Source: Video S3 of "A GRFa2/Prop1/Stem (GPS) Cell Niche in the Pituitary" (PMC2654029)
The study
The authors examine pituitary cells that carry GFRa2, a co-receptor for the ligand Neurturin, in rodent and human tissue. They also purify these cells from dispersed pituitaries with an anti-GFRa2 antibody and test how they behave in culture.

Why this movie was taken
It is part of the basic description of the purified cells in suspension culture. GFRa2-positive cells, most likely from male rat pituitary (the paper says most culture work used rat), were kept in uncoated wells in a serum-free conditioned medium called SpherM. Multicellular spheroids were video-recorded after about 5 to 7 days. This is a single-panel transmitted-light view of one unstained spheroid; there is no fluorescent marker, and the green tone is not stated to report anything. The view is shifted and more magnified in the last frame than in the first. Frame interval, total duration and scale are not given, and no clock is printed.

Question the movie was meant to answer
What does a living spheroid of these cells look like, and is there any movement in it or at its surface, and if so where?

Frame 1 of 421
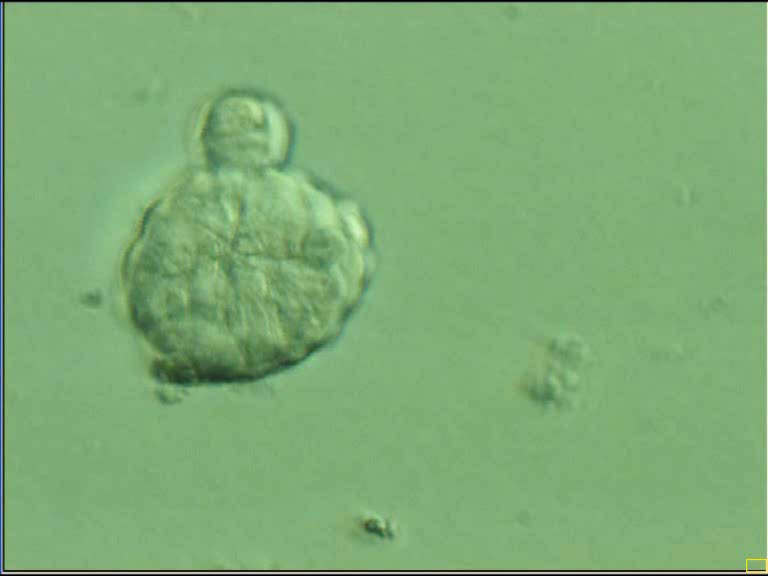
The spheroid is a small, cohesive cluster of GFRa2-positive pituitary cells, held in suspension because the uncoated plastic offers little to grip, so cells adhere mainly to one another. GFRa2 is a GPI-anchored co-receptor that binds Neurturin and typically signals through RET; nothing in this unstained view reports that signalling. In the intact rat gland, the epithelium lining the remnant of Rathke's cleft mixes multiciliated cells with cells bearing only microvilli, all facing a lumen (PMC10218750). Purified cells with such polarity could rebuild part of that arrangement, and beating cilia, membrane blebbing or cell rearrangement would each move differently. The movie tests whether any such activity exists, and where.

At this moment the cells are packed into a compact, smoothly bounded body. Fine seams, probably cell borders, converge near its middle like a rosette, suggesting wedge-shaped cells around a common centre; no open lumen is evident. A rounded knob of one or a few cells remains attached by a broad neck. On the opposite margin, a few outer cells carry a faint fringe of short, hair-like projections, the longest about one-twentieth of the spheroid's width. These could be cilia, microvilli or clinging debris; whether they move cannot be judged from one still.

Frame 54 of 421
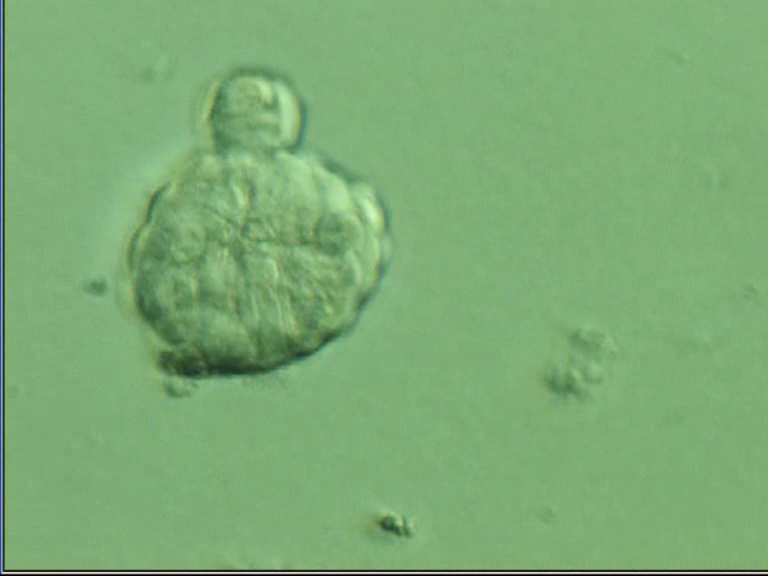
The spheroid holds its architecture over this interval, with no cell visibly changing place or shape. Its apparent slight growth and drift are a gradual zoom and shift of the view, since the loose material around it spreads and moves almost in step, so they are neither swelling nor swimming. The cells keep the same neighbours, and the seams still meet at the same central point, which makes the rosette more likely to be a real arrangement, probably held by cell–cell adhesion. The attached knob keeps its neck and neither pinches off nor divides.

The exception to the stillness is the fringe opposite the knob. It stays on the same outer cells, but its fine hairs change from one new image to the next more than the open medium does, and somewhat more than the sharper-edged fragment nearby. That is what attached, flexing projections such as motile cilia would do, although passive flutter could look similar and no stroke can be followed. Without a known frame interval, the still cell bodies may simply mean that little time has passed, because cell rearrangement usually takes many minutes to hours.

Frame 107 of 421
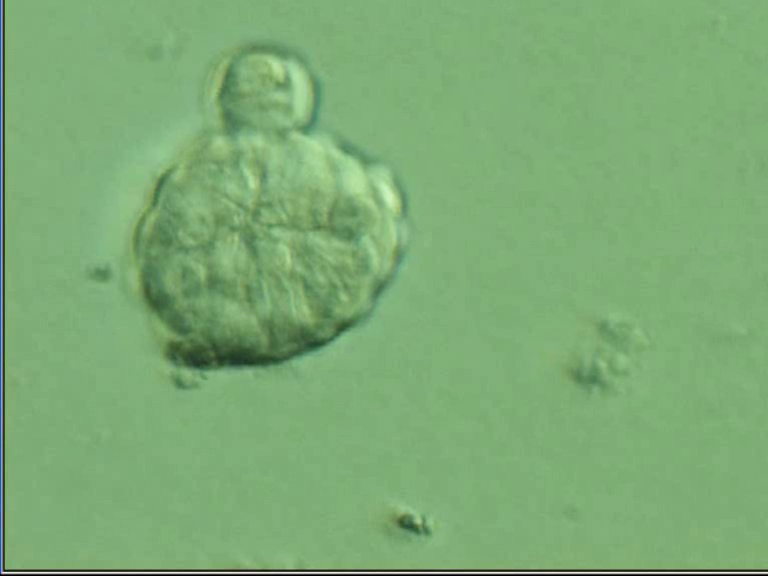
The spheroid's body is again structurally quiet: its cells keep their neighbours, the seams still converge on the same centre, and the knob keeps its neck and internal pattern. The continuing enlargement matches the spreading of most surrounding particles, so it is still the zoom rather than growth. The fringe on the margin opposite the knob keeps its place on the same outer cells, while its hairs change about twice as much between images as the open medium beside them.

The spheroid neither turns nor travels relative to nearby specks, and the small fragment hanging at its corner stays put. Freely floating clusters with many outward-facing, coordinated motile cilia can rotate or swim; in another recording from the same study, a hollow spheroid travels across the dish past stationary particles. The stillness here therefore argues against strong propulsion over the whole surface, unless the spheroid is lightly stuck to the plastic. It fits a local patch like this fringe, whose thrust would be small, and it does not exclude cilia facing inward toward the rosette centre. No bleb or pulsation stands out at the margin.

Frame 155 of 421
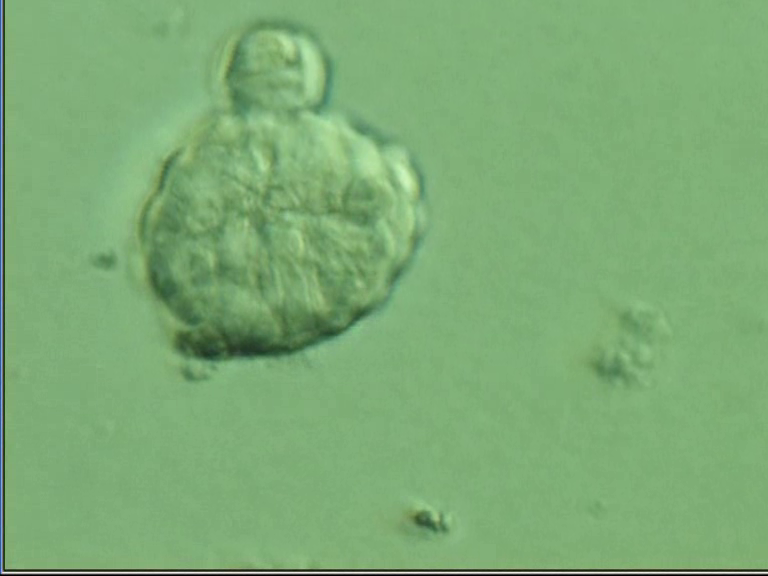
The spheroid's cells do not visibly rearrange, bleb or divide over this interval; the knob stays attached, and the spheroid and nearby specks enlarge together with the continuing zoom.

The larger view makes the cells' likely orientation easier to read. Rounded profiles, probably nuclei or the bulky parts of cell bodies, lie mostly toward the outside, while the seams narrow toward the shared centre. That fits wedge-shaped epithelial cells with their apical ends pointing inward, as in other epithelial rosettes, where junctions and contractile actin gather at the apical side. No polarity or junction marker is shown, so this remains an inference, and tight packing alone could produce a similar pattern.

The centre shows no local flicker that would suggest beating inside a narrow lumen. The outer fringe opposite the knob, by contrast, keeps changing its fine outline while the cells beneath keep their places. If these projections are cilia, at least a few cells point a ciliated surface outward, toward the medium, alongside any that face inward.

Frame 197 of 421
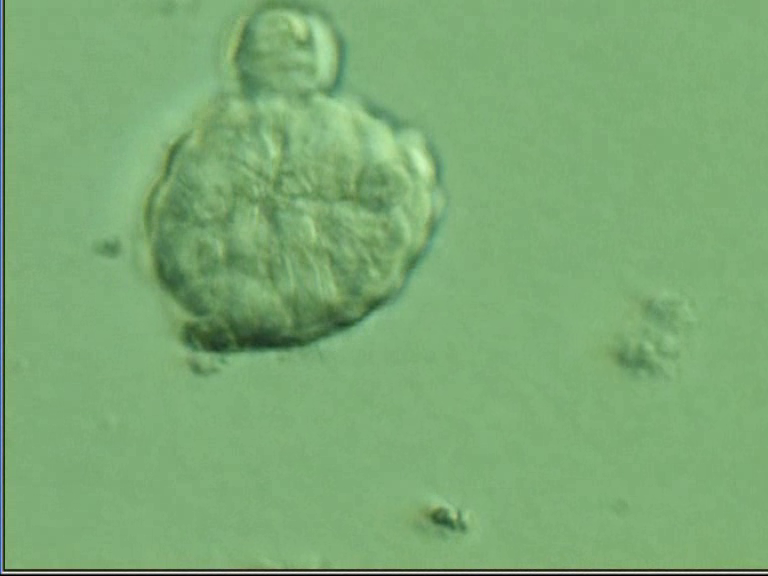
The spheroid's body remains quiet, while the margin opposite the knob continues to be its one restless stretch. The fringe of short, hair-like projections extends just beyond the cell edge there, separated by a bare stretch of margin from the darker corner and its hanging fragment. Its fine outline varies between images more than twice as much as the empty medium nearby, while the cells beneath keep their places, as expected if a few outer cells carried moving cilia. Thin, passively fluttering protrusions remain possible, because the hairs follow no stroke that can be read.

A small ciliated patch would fit the lack of rotation, because it would produce little thrust. It would also mean that at least some cells face their ciliated surface outward, whereas the rosette suggests inward-facing apical ends; both arrangements could coexist. The seams still converge, and the knob stays attached without dividing or merging.

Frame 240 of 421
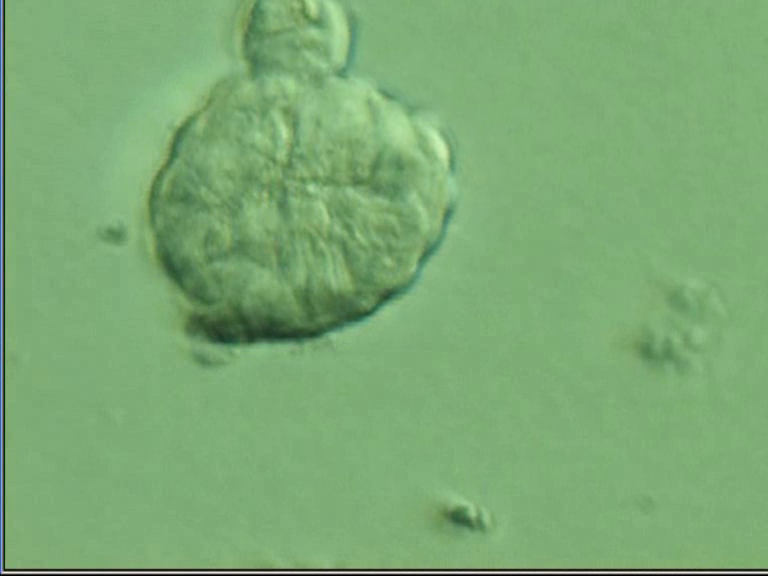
The spheroid again keeps its structure: the same cells meet at the rosette centre, and no cell visibly divides, blebs or changes neighbours. The knob remains joined by its neck, although its far end is now leaving the view.

The pattern of seams at the centre changes slightly just after the start of the interval, and a small bright point stands out beside them. The loose particles blur at about the same time, so the focal plane has probably shifted; I would not read this as junctions tightening or a lumen opening. The point could be a granule or a tiny gap between apical ends.

The outer hair of the fringe, on the side away from the darker corner, gives the best view of movement so far. It stands out straight and dark near frame 208, then within a few images it is shorter, fainter and bent, and later straight again. Its base stays on the same cell edge. An anchored, flexing projection fits this better than rigid debris, and motile cilia are the likeliest kind, but the sequence is too coarse to give a stroke or rate, and the spheroid shows no rotation that would indicate strong thrust.

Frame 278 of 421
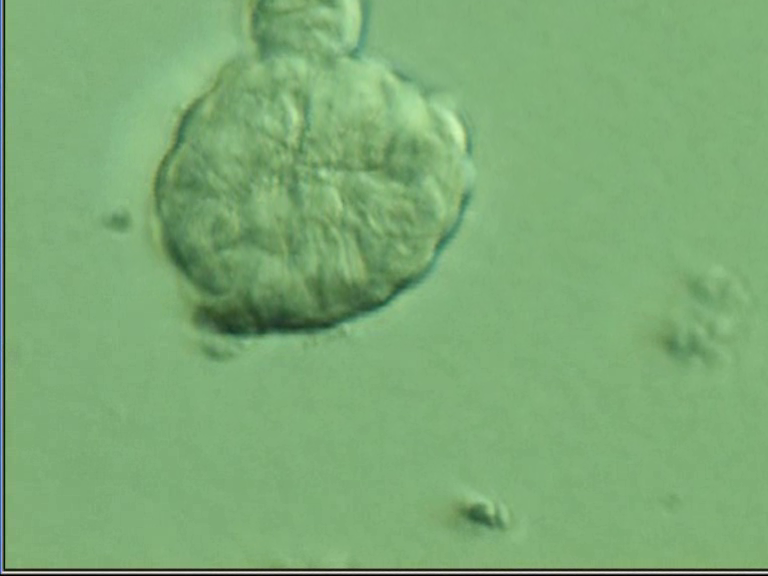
The spheroid's cell bodies hold steady again: no cell divides, blebs or trades neighbours, and the slight enlargement and displacement are shared with the surrounding particles as the view changes.

The bright point beside the rosette centre keeps its place against the same seam throughout, so it is a lasting feature of the cells rather than flicker. A freely moving vesicle would probably wander, so a fixed granule or a small gap between apical ends fits better, though neither is identified.

The fringe on the margin opposite the knob still changes more between images than either the open medium or the sharp-edged fragment hanging at the darker corner, which supports real movement of the hairs although no stroke or rhythm emerges. The fragment is not swept away. It hangs some distance along the margin from the fringe, so it tests only for far-reaching flow: if cilia beat here, their current is too weak or too local to dislodge it, or the fragment is stuck to the cells.

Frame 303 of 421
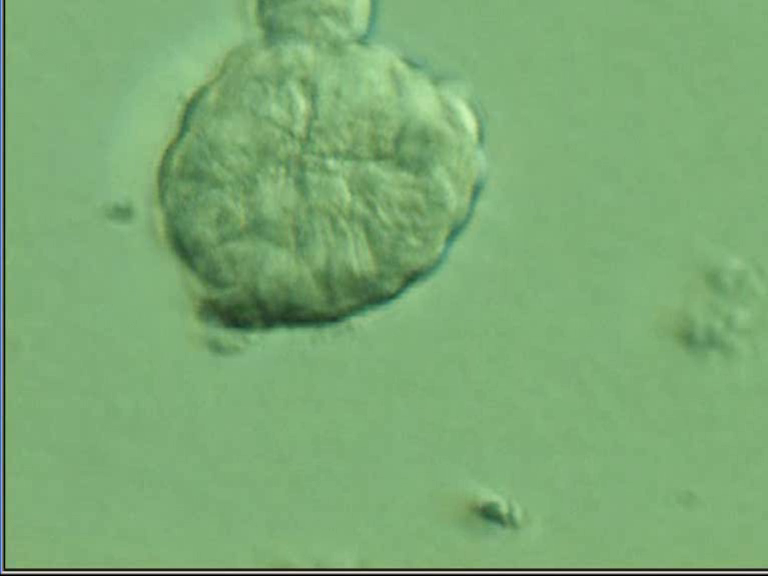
The spheroid again shows no division, blebbing or exchange of neighbours. Its displacement and slight enlargement are shared with most surrounding particles, so it is neither swimming nor growing. One loose, out-of-focus cluster lying farther off has crept toward the spheroid by roughly 4% of the spheroid's width since the start; slow passive drift fits, and this gives no pattern of flow around the fringe.

The cells between the rosette centre and the fringed margin keep fine, nearly parallel streaks running outward, probably borders of narrow, elongated cells. Their steadiness fits epithelial cells held in place by adhesion and the cytoskeleton, though surface folds could look similar.

This raises a question about polarity. The fringe still stays on the same outer cells and still changes more than its surroundings. If those cells span from centre to surface with their apical ends inward, the hairs would lie on their basal side, where motile cilia are not expected. Since inward polarity is only inferred from the rosette, some outer cells may instead face the medium; otherwise the hairs would have to be another kind of thin, flexible protrusion.

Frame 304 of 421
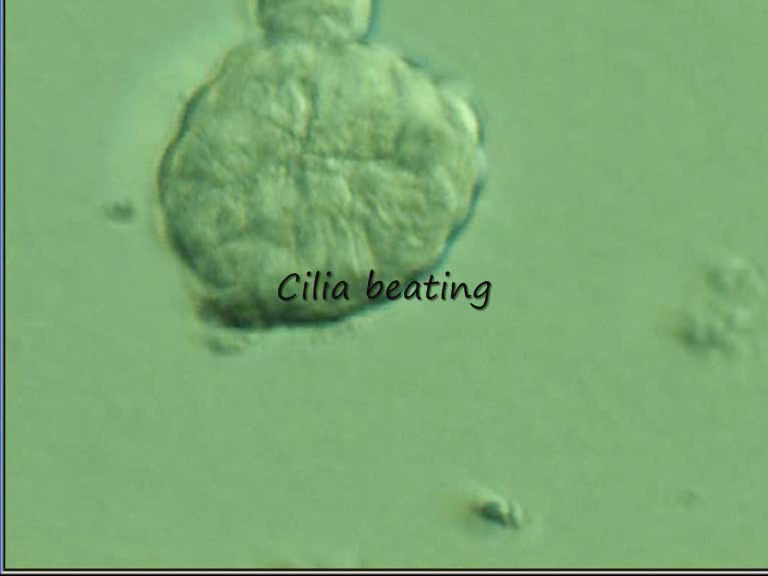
The spheroid's cells do not change between these two frames, which repeat the same image, but the authors' caption "Cilia beating" now appears over the cells just inside the fringe. This is their interpretation, presumably from watching the cells live or the recording at full speed, and not a new event. It makes motile cilia the leading explanation for a fringe whose hairs have been shifting since the start of the movie.

If so, some cells have probably kept or rebuilt a ciliated surface like that of the pituitary cleft, where multiciliated cells are found in the intact rat gland (PMC10218750). In other ciliated epithelia, dynein motors bend the cilia several to tens of times per second, which video can blur or undersample, while the cell bodies stay still. Such cilia would normally mark an apical surface, so these outer cells would probably face the medium. The steady spheroid and unmoved fragment suggest a small patch or weak flow.

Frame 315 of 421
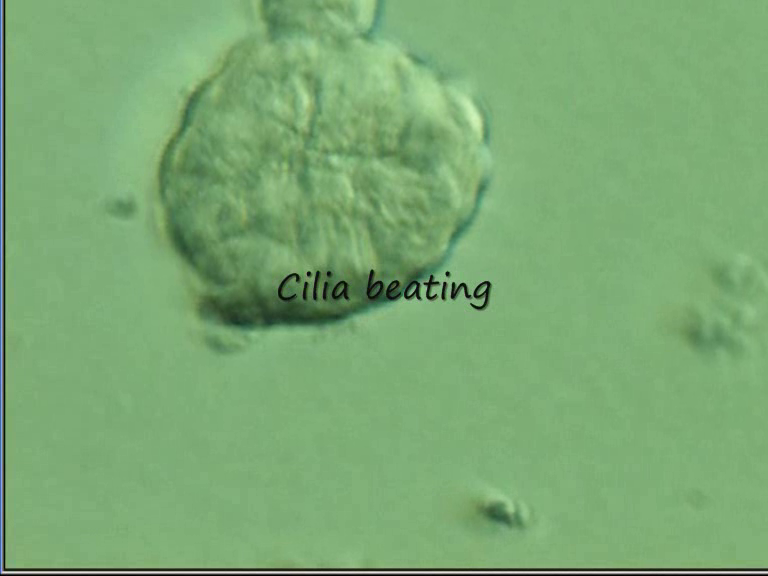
The spheroid's cells do not visibly change: the seams meet at the same centre, the elongated streaks keep their spacing, and the knob stays attached. The slight enlargement and shift are again shared with the surrounding particles.

The margin under the fringe neither rocks nor ripples, while the hairs just outside it, immediately below the caption, keep changing more than the open medium and the fixed fragment. Movement in the projections above a still cell edge fits motile cilia, because in other ciliated epithelia basal bodies are anchored in the apical cytoskeleton, so the shafts bend while the cell surface stays nearly still. Slow contraction or blebbing of the outer cells would instead deform the margin, which does not happen here. The direction and rhythm of bending cannot be read, so the frames support local movement, and the authors' caption supplies its identification as ciliary beating. The fragment keeps its place, giving no sign of a flow strong enough to carry it off.

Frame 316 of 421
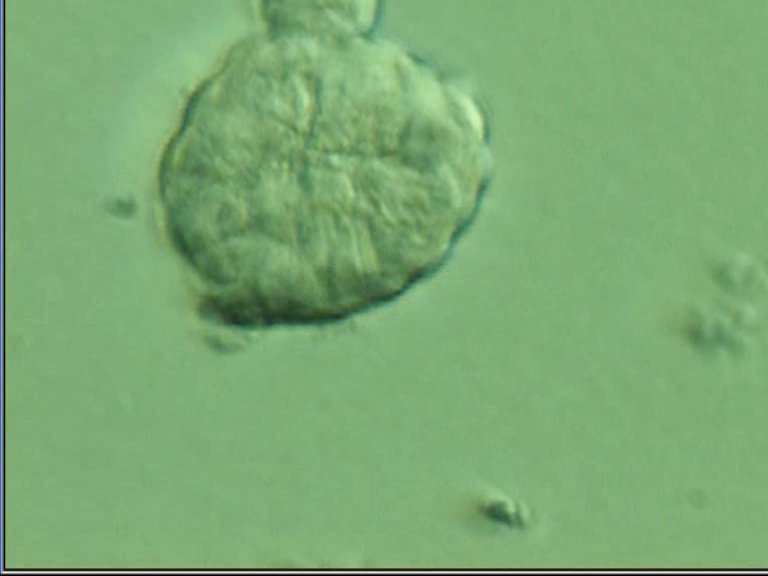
The spheroid's cells do not change between these two frames, which again repeat the same image: the seams, the elongated streaks and the hanging fragment all keep their places. Only the authors' caption has gone, so its disappearance does not mean that beating stopped.

The outer cells that the caption covered are visible again, and beyond the fringe their margin is smooth and continuous, with no bleb. The hairs occupy only the neighbouring short stretch, between this smooth margin and the bare stretch that leads to the darker corner. This uneven distribution fits a few ciliated cells among mostly unciliated ones, a mixture that also occurs in the rat pituitary cleft (PMC10218750) and would give little net thrust here, although cilia pointing toward or away from the viewer could be missed. Faint speckling where the lettering was is a compression remnant and should not be read as ciliary movement.

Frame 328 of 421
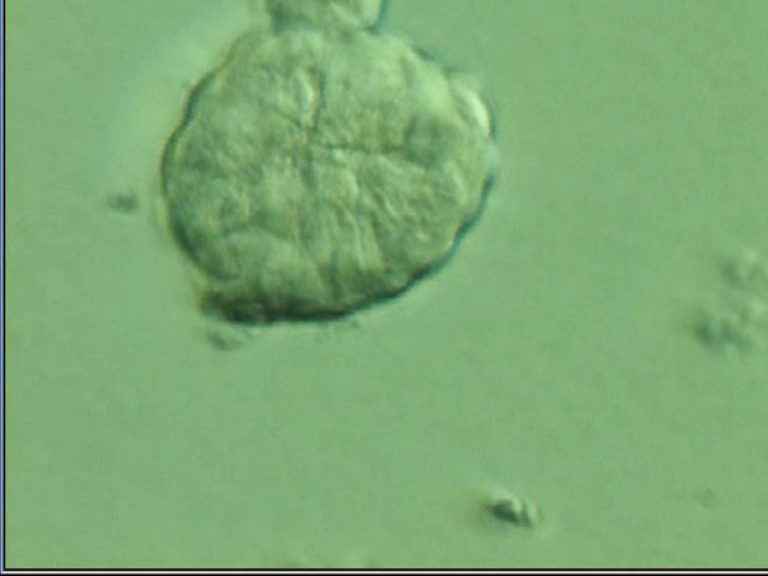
The spheroid keeps its architecture. The seams meet at the same centre, the elongated streaks and the bright point beside the centre hold their positions, and no cell divides, blebs or changes neighbours. The small displacement is shared with the surrounding particles, so it is the view that moves.

With the caption gone, the fringe is still on the same outer cells, clear of the darker corner. Its short bristles look sharper at some moments and fainter at others, while the cell edge beneath stays smooth and still. These changes are more than twice those of the open medium and about one and a half times those of the fixed fragment, so they are probably real movement. This fits anchored cilia beating faster than the images can follow; no stroke or rhythm is visible.

If the authors' reading is right, these are motile cilia rather than the single, usually non-motile primary cilia many cells carry. Dynein-driven beating consumes ATP, so it would also indicate that those outer cells are alive and metabolically active, which the still cell bodies cannot show.

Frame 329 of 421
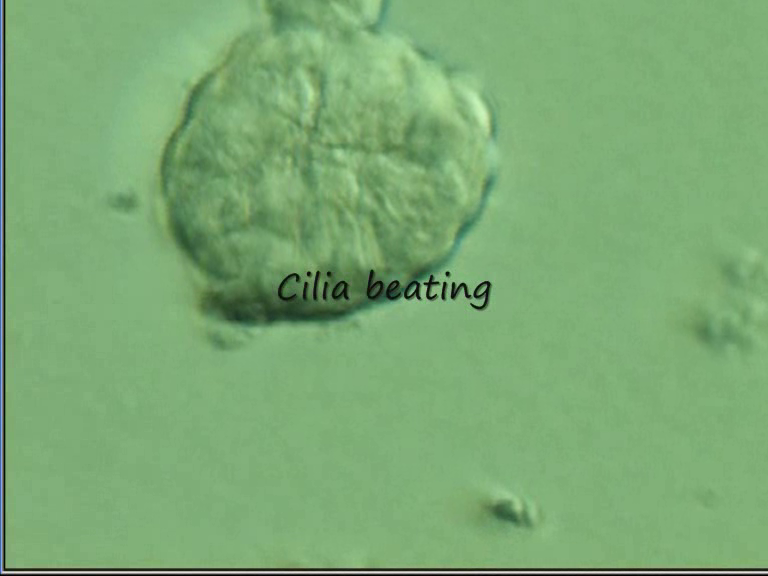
The spheroid's cells do not change between these two frames, which repeat the same image: the seams, elongated streaks, margin and hanging fragment all keep their places. Only the authors' caption has returned. It has now been on and off for similar stretches of roughly a dozen frames, so it is probably a flashing label rather than a marker of when the cilia beat and rest.

The fringe remains just outside the same outer cells, with or without the caption, which fits a lasting surface structure such as a small tuft of cilia. Its hairs were also shifting before the first caption and while the caption was off. In other ciliated epithelia motile cilia usually beat continuously, with their rate tuned by calcium and cyclic nucleotides, so no stop and start need be expected here.

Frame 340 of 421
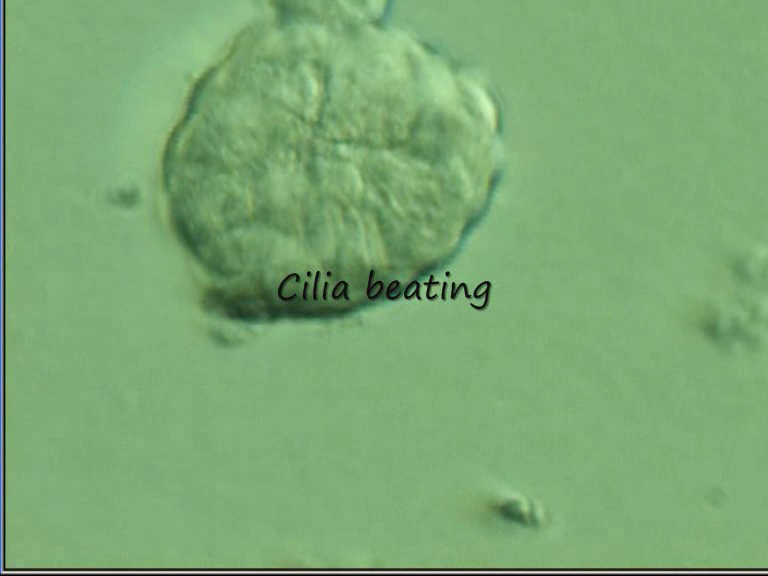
The spheroid does not visibly change its organisation. The same seams meet at the centre, the bright point beside them stays put, and no cell divides, blebs or changes neighbours. The small shift is shared with the surrounding particles.

The short bristles of the fringe remain just outside the smooth margin, below the first part of the caption and some way along from the darker corner and its fragment. This separation makes it unlikely that the fringe is part of the fragment, and may also help explain why the fragment is not swept away. The bristles again change more than the fragment or the open medium, so some movement is likely, although no stroke can be followed.

If they are motile cilia, it matters whether each cell carries one or many: in other tissues, multiciliated cells are terminally differentiated (PMC10689204), so such a patch could be more specialised than its neighbours. This view cannot count cilia per cell.

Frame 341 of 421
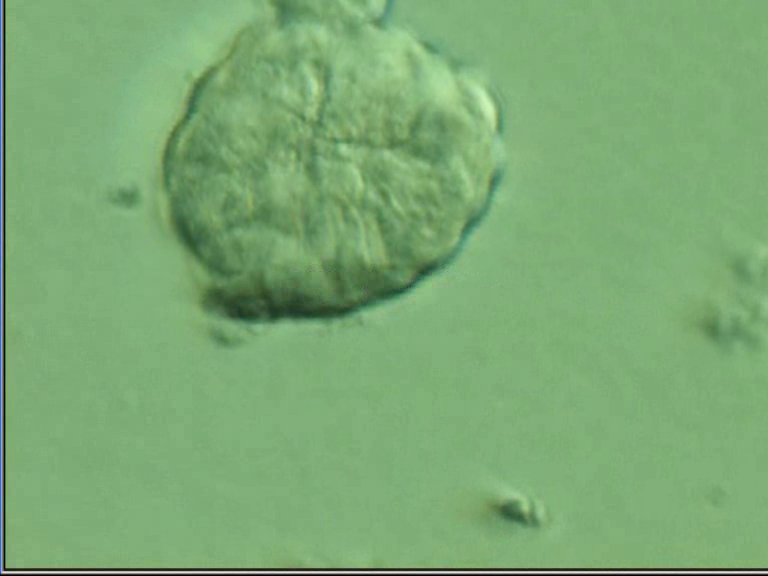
The spheroid's cells do not change in this single step, which repeats the same image: the seams, the bright point, the smooth margin and the hanging fragment all keep their places. Only the caption has gone, after about another dozen frames, which strengthens the reading that it is a flashing label unrelated to any pause in beating.

The faint bristles remain outside the same outer cells, and the newly uncovered view shows the elongated streaks running toward this part of the margin but fading in a darker band before they reach it. It is therefore unclear whether the bristle-bearing cells extend inward to the rosette or form a separate outer layer. That matters for polarity: a separate layer could face its apical, ciliated side to the medium while deeper cells point theirs inward.

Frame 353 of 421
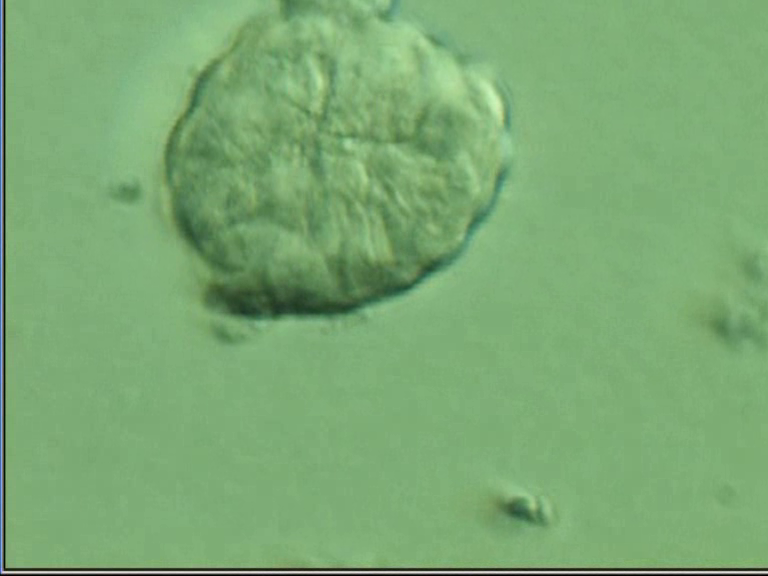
The spheroid's cells keep their organisation throughout this caption-free stretch: the seams, elongated streaks and bright point stay in register, and the slight shift is shared with the surrounding particles.

The bristles persist along one short stretch of outer margin, about one-fifth of the spheroid's width and perhaps one or a few cells across, while the margin on either side looks smooth. They change between images about twice as much as the open medium, and the cell edge beneath does not move. This fits a local group of anchored, beating cilia.

Their length is a caution, however. The bristles project only about one-twentieth of the spheroid's width, which looks short beside the cells, whereas motile cilia in other mammalian epithelia are commonly several micrometres long. Fast-moving tips may blur away or the cilia may be tilted. Microvilli, which also occur in the cleft lining (PMC10218750), could look similar at rest, but actively beating microvilli would not be expected. Without a scale the length cannot settle this, so the frames support movement and the authors' caption names it.

